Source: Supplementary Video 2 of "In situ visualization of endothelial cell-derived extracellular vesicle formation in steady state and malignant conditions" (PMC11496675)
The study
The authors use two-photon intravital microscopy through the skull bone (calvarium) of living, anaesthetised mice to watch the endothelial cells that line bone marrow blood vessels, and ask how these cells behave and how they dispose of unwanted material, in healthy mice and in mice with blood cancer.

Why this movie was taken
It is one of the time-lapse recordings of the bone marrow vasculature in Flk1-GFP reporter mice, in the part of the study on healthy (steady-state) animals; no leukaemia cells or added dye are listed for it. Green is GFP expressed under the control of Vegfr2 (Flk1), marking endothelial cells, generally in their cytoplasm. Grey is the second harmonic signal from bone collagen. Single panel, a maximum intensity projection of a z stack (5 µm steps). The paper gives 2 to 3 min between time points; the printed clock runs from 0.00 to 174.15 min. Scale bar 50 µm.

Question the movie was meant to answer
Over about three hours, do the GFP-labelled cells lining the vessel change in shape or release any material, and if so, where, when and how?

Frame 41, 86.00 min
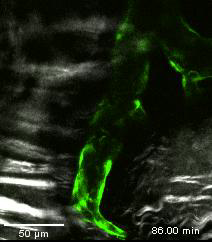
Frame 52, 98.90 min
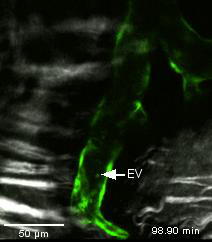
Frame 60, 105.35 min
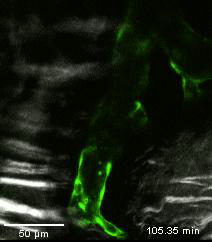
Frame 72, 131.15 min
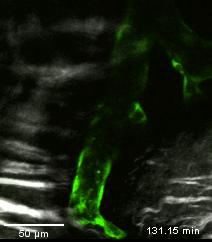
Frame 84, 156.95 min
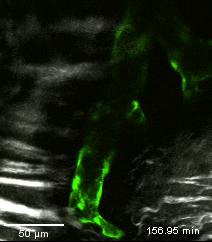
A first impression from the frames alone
Endothelial bleb gives rise to a lumen particle that stays near its origin, rejoins the wall and extends again on a thin bridge. Seen: a bump (about 92-95 min) becomes a bleb (96.75 min, author-labelled), then a lumen speck (98.90 min, author-labelled EV), then a round dot of about 3 µm. The dot holds station, touches the wall at about 114-125 min, is joined by a bridge at 126.85 min and looks separate at 129-131 min. The label implies completed release, but this sequence also fits a long-lived tethered bleb or a vesicle that is recaptured and re-extended. Established knowledge: simple blebs retract within 1-2 min, so this is far slower. Inference: endothelium may hold or take back its own shed cytoplasm. Pinching itself falls between time points, and identity between time points is not certain.

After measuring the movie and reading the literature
Shed vessel-cell blob lingers and touches wall again
In one event in one mouse vessel, a 3-micron green blob that the authors label a released vesicle stayed beside the vessel wall for half an hour, touched a neighbouring stretch of wall for about ten minutes, and then looked separate again.

The test that would decide this, finding or excluding a stalk in raw z planes, cannot be run on a projection. What follows is one event in one vessel.

The paper says marrow endothelium blebs and releases large vesicles into blood. Here the authors mark a bleb (96.75 min) and, one time point later, an EV. What does that particle do next?

The file pads both moments with held images, so the event spans 19 true time points; drift is under a pixel. Seen: a bump on the lower bright wall segment, a faint spot 7-9 µm away, then a dot about 3 µm across that stays within 4 x 2 µm at 15 of 15 time points from 101 to 131 min. It touches the wall at 101 min, which the first reader did not note, and at 6 of 6 time points from 114 to 125 min. One frame, 126.85 min, shows a bridge; at 129-131 min it is clear.

The bridge is the weakest part. Its gap ratio (0.49) is close to frames 61 and 63 (0.42, 0.48), and although it exceeds a profile from neighbouring rows, so does the wall in that frame.

Two corrections. The dot meets the upper segment, whereas the bump was on the lower one, as Fig. 1g(i) draws; return to origin is not supported. And identity is reasonable only within frames 58-72: the bump-to-dot link skips micrometres, and at frame 73 a dimmer dot lies 5 µm higher, where another had been.

Video 3 appears to be the same event. It puts the dot near wall depth, but also renders the earlier blob apart from the wall at 95-99 min, and stops at 109 min. The full sequence repeats in 0 of 5 movies opened. Video 4 has one EV near its bleb and Video 7 one EV meeting endothelium.

I favour a particle held at the wall by an unseen link or adhesion (about 50%), assuming flow, which was not measured. Different objects or a protrusion of the upper segment are the main rival (28%). The dot's signal about halves after contact; transfer would do this, but so would focus or a new object.

The paper reports release and EV-endothelium contact in general; I found no account of this sequel. Persistent endothelial blebs are known in zebrafish. What remains is a caution for this event: a dot labelled as a released EV was later seen against the wall, so its complete release is not established by 2-min projections.

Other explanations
1. Different particles at successive times, or a protrusion of the upper segment from the start (28%). For: other dots in 59-61 and 73-90; signal halves between 70 and 71; jump at 73; touch at frame 58. Against: positions continuous through 58-72.

2. Projection or focus overlap (10%). For: MIP, 5 µm steps; brightness changes; no depth data after 109 min. Against: near wall depth in Video 3 before contact.

3. Free vesicle in stalled or very slow flow (8%). For: Video 7's labelled EV moves only tens of µm in about 14 min. Against: no drift here.

4. Blood or immune cell carrying GFP (4%). For: paper finds GFP in immune cells. Against: compact 3 µm dot after a bump.

Transfer of contents to the wall: untested. The drop from about 2600 to 1250 would fit it, but so would focus, dimming of the upper segment or a new object.

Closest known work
Nearest, PMC11496675 (source; opened): same movie, bleb to EV, and a different EV meeting endothelium then undetectable. Left as new: what this labelled EV does after 109 min.

PMC8384253 (passages read): zebrafish endothelial EVs in flow, some static or captured, and EV transfer between cells. Differs: no bleb-to-EV-to-wall sequence in the passages read.

PMC7603353 (passages read): induced endothelial blebs in zebrafish; 52/100 retract, 27/100 persist. Same: long-lived endothelial blebs exist, so slowness alone is not new. Differs: Marcksl1-induced basal blebs, no vesicle.

PMC10023159 (abstract only): C. elegans exophers engulfed by a neighbouring cell; not endothelium.

PMC11473597 (abstract only): migrasomes, vesicles on retraction fibres; not shown here.

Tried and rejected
Repeated frames: found and excluded. Drift: under 1 px. Blur as cause of the bridge: made less likely in frame 70, not excluded (imperfect control). Bleaching as cause of the halving: reference wall stable, but local focus not excluded. Track beyond frame 72: rejected for jump and dimming. Return to the origin: rejected, the contact is on the other segment. Repeat in Videos 5 and 6: not trackable.

